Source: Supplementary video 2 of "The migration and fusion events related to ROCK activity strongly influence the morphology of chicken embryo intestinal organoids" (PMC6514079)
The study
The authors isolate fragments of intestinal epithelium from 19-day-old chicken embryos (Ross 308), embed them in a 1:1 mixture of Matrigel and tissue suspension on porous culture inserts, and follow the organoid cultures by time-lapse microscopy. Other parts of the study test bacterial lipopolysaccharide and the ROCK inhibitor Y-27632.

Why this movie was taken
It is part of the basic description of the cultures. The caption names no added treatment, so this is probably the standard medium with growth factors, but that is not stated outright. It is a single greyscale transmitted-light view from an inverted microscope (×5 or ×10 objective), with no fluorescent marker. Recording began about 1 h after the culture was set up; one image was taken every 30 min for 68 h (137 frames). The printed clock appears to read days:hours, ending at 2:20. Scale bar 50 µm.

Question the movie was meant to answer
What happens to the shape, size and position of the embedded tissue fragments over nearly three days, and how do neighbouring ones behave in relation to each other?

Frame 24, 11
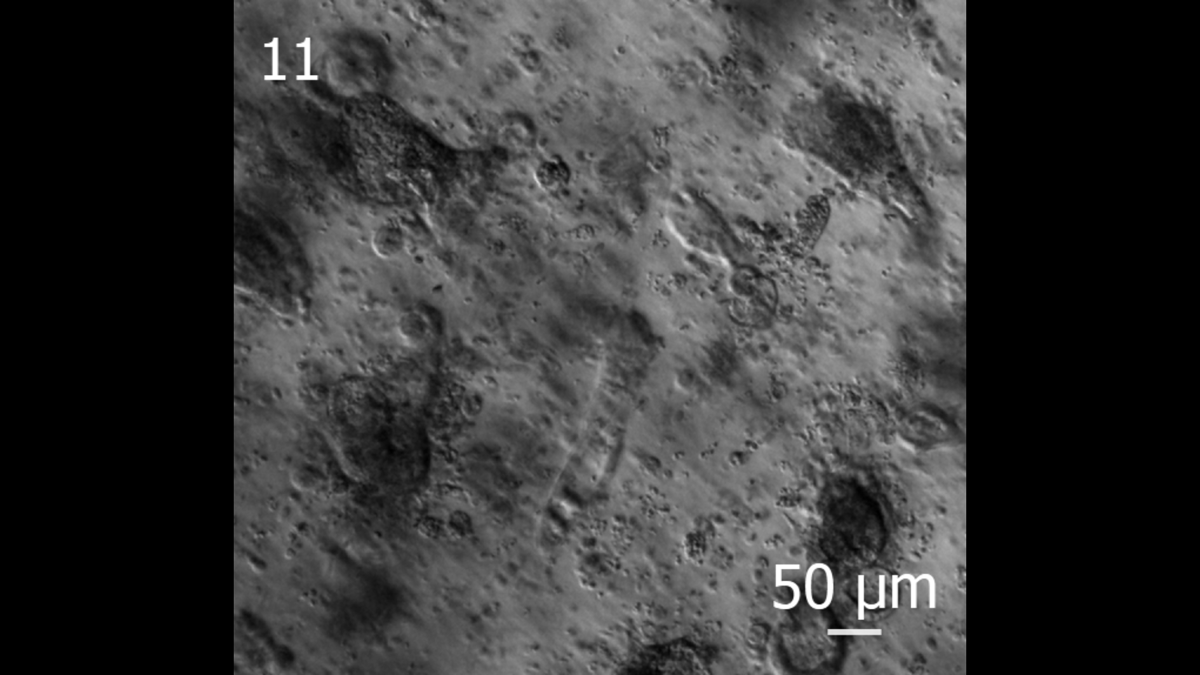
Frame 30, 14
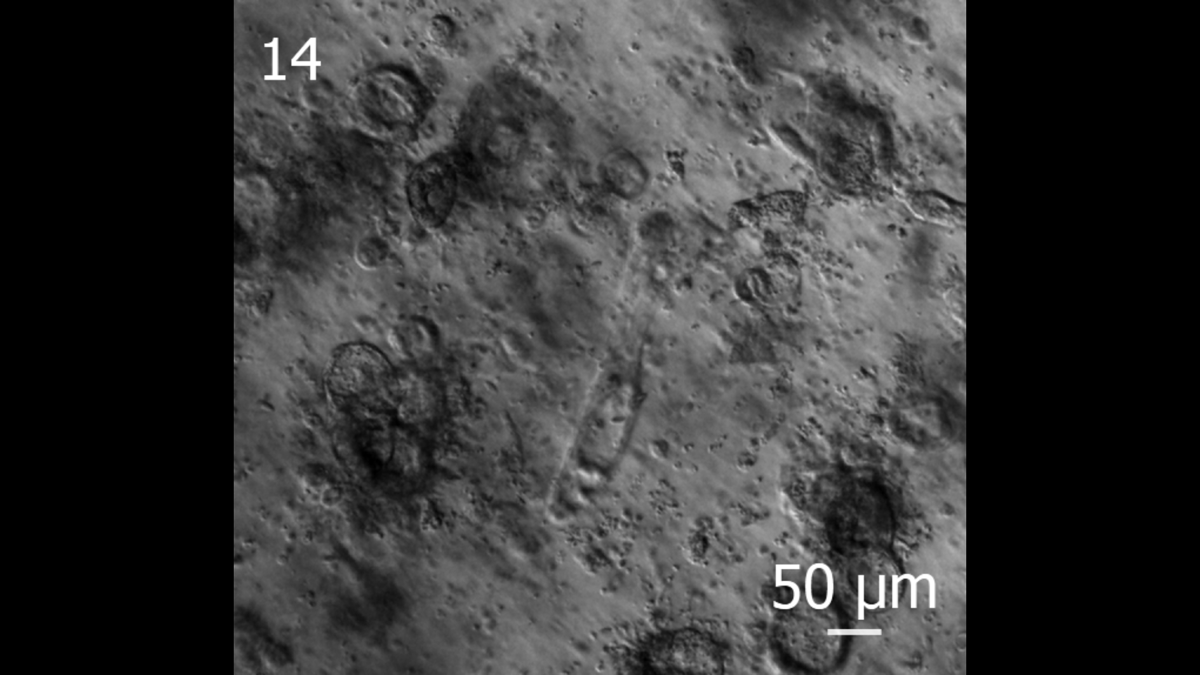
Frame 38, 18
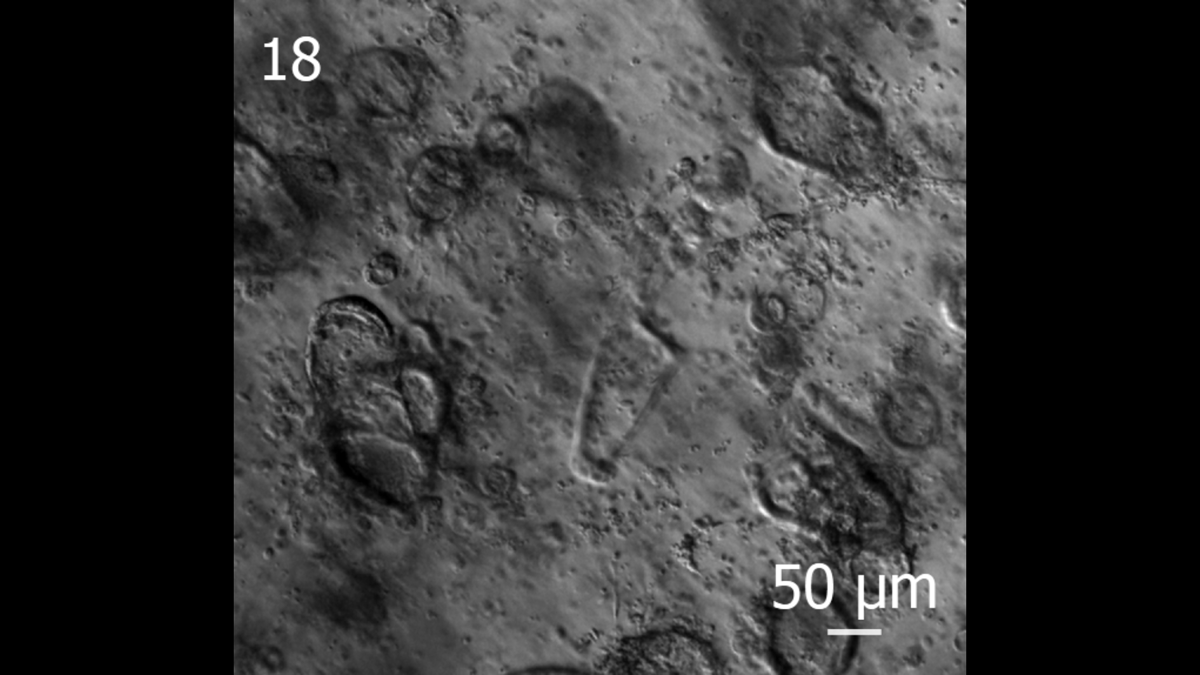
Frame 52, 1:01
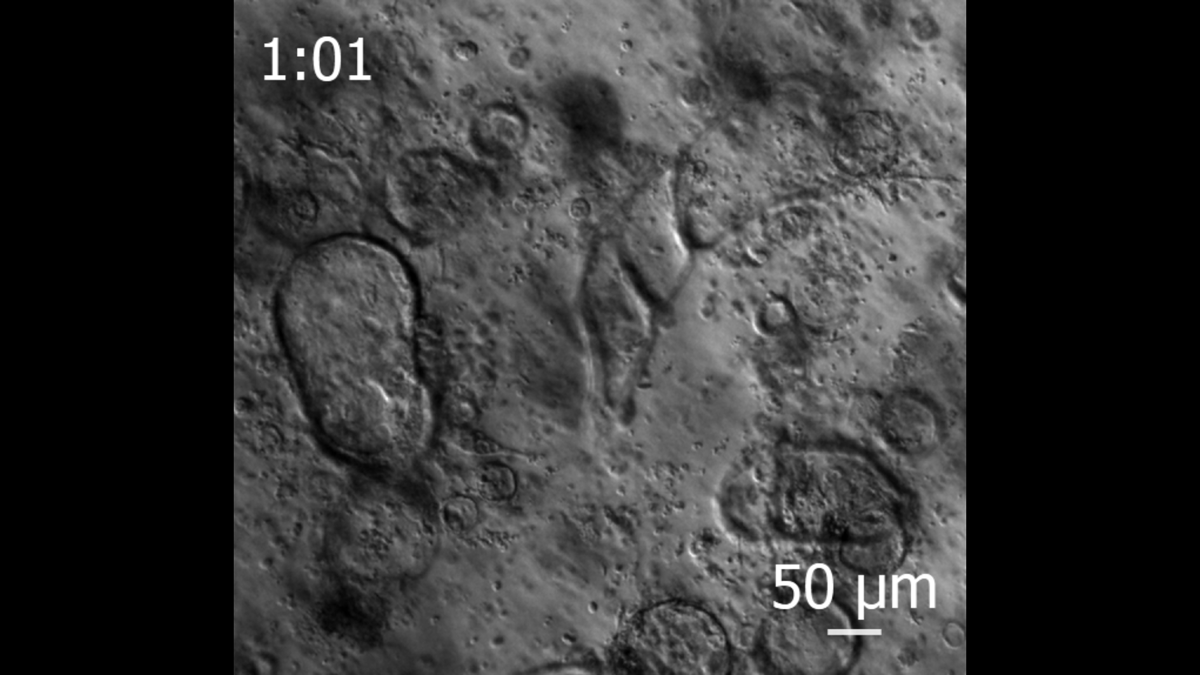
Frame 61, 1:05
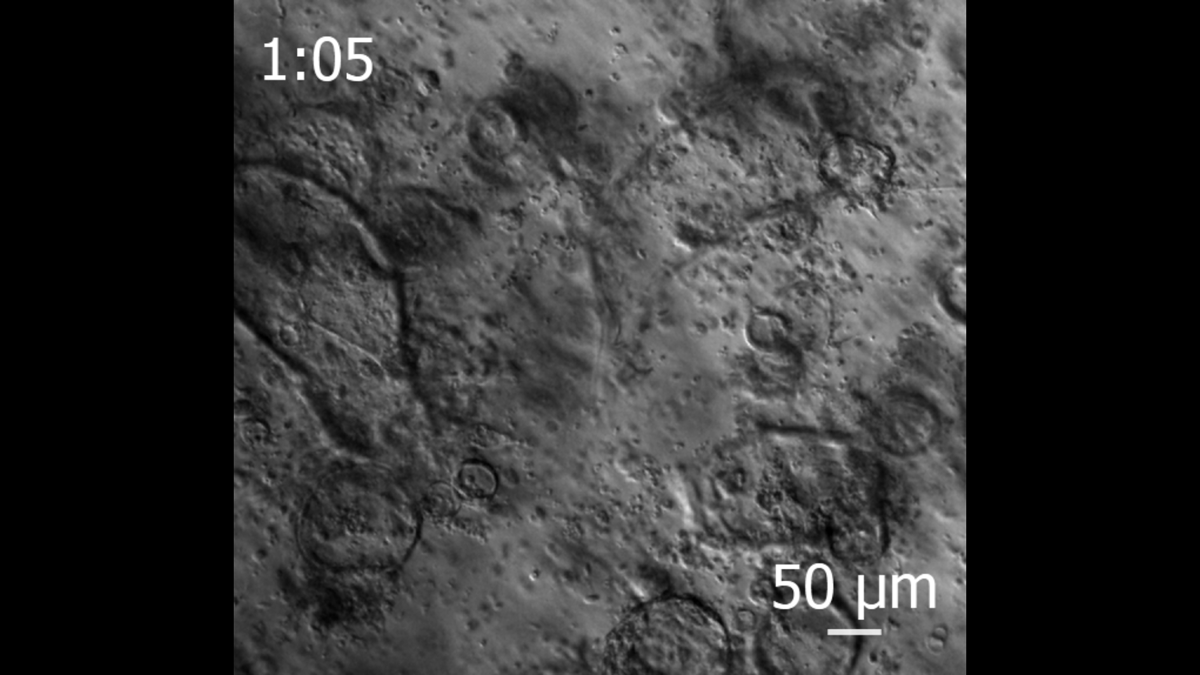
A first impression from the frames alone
A strand of grainy clusters seems to mark out the path that the organoid wall later follows. Seen: from about clock 15 to 18 an arc of small clusters and grains stretches from the corner of the upper-right fragment across otherwise open gel toward the pocket. Between 20 and 1:01 the fragment's corner advances over 100 µm in that direction, its lower wall lies close to the arc, and it meets the pocket. The pocket also turned a sharp corner toward the gap before they touched. The notes describe the joining, but not that a bridge seems to come first. Known: in other systems contractile tissues align matrix between them and migrate along it. Inference: an aligned matrix or cell bridge may guide organoids toward each other before fusion; alternatively, the wall simply swept up loose cells that lay in its way.

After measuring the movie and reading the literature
Grainy line precedes an organoid wall; guidance untested
In one fusion event, a line of grains lay close to where the lower edge of two joining chick gut organoids settled hours later, but a migrating tube-shaped organoid had already crossed the gap beside it, and whether the line guided anything was not tested.

Whether the strand guides organoids was not tested and cannot be from this movie: there is no label, no cutting, and one event.

Chick gut fragments in Matrigel grow into hollow organoids, some of which crawl and fuse. The first reader saw a strand of grains between two of them that seemed to mark the route of a later wall.

The strand is real. At frames 34-39 a grainy arc about 180 µm long lies below the gap, with a thin smooth line along it at frames 39-40. It is grainier and more continuous than most random placements of the curve, though the curve was chosen after looking. At three of four tracked positions the fragment's lower wall moves to within about 20 px by frame 54, stays within about 16 px to frame 73, and then passes 30-35 px beyond. That closeness is about the position error, and the tracking used hand anchors. The grains look still at x about 793-828, but others nearby drift by tens of pixels, and at several frames the grain peak lies 10 px inside the arc.

The account of the approach needs correcting. The "pocket" is a migrating tube. It reaches the fragment at clock 20-22, with clusters and a bright compartment already in the gap, as the authors outline in Fig. 1b. The later travel of the fragment's corner looks largely like a shared junction sliding along a partner it already touches. The tube crossed the gap beside the arc, and the wall moved mainly across the arc. Both weaken guidance without excluding it.

My preferred reading, at about even odds, is that loose cells and debris gathered at the common border of joining pieces and were later passed or taken in; a dark cluster on the wall at frames 70-76 seems to lie inside the outline by frame 84 (by eye). What the grains are is inferred. A matrix or myofibroblast strand remains possible, because the line continues beyond the fragment and the cultures contain myofibroblasts.

No other movie gives a measurable repeat. Video 3 and the LPS panel of video 4 offer visual parallels; video 1 is too crowded.

The paper shows the fusion but does not describe the strand. Cell bridges before spheroid fusion (PMC10189430) and collagen-borne tension that lets epithelial structures merge (PMC3972096) are known; in the latter, Matrigel impairs the matrix response. What is left as new is a single unlabelled description. Labelled matrix and cells, and cutting the strand before contact, would decide.

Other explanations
1. Tension-aligned matrix or myofibroblast strand guiding the approach (first reader), about 20%. For: the line precedes the wall by hours, spans the gap and continues beyond the fragment; the cultures contain some myofibroblasts. Against: the tube tip crosses the gap beside the line; the wall moves mainly across it and later passes it by 30-35 px. The deciding tests cannot be run on this movie.
2. Wall or fragment sweeps or pulls loose cells into line, about 10%. For: clusters shift into line at f20-34 while the fragment is changing shape; grains near x735-765 drift; apparent uptake at f70-84. Against: at x about 793-828 the grain band is in line before the wall reaches it.
3. Chance or focal-plane effect, about 20%. For: one event, arc chosen afterwards, speck-rich gel, focus changes, position error as large as the match. Against: grain continuity in the top 0.03-0.6% of random placements.

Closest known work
Nearest: PMC6514079 (opened), same event; reports approach and fusion. Left as new: only the description of a grainy line near the later wall, in one event.
PMC10189430 (opened, passages): mesenchymal stem cell spheroids in alginate; migrating cells bridge neighbours and fusion follows; ROCK and Rac1 inhibitors block migration. Same: cell bridge before fusion. Differs: mesenchymal cells, different gel, cells identified.
PMC3972096 (opened, passages): breast epithelial cells reorganise collagen; states that long-range tension lets structures merge; adding Matrigel impairs reorganisation. Same: matrix-line idea. Differs: collagen imaged; Matrigel weakens the effect.
Abstract only, not opened: PMC7387529, PMC10805323, PMC6021282.

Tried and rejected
Rigid registration to specks: specks disagree, so raw coordinates were used. Red/cyan overlays: too cluttered; replaced by kymographs. Unanchored wall tracking was not used because several edges cross. Track at x841 unreliable after f55. Parallel-offset grain power: peak on the arc at frames 34, 39, 40 but 10 px inside at 32, 36, 38; at frames 28 and 30 the offset profile peaks off the arc. Not run: null for wall stopping at arbitrary lines, tracking of individual grains, counts of fusions with and without strands.

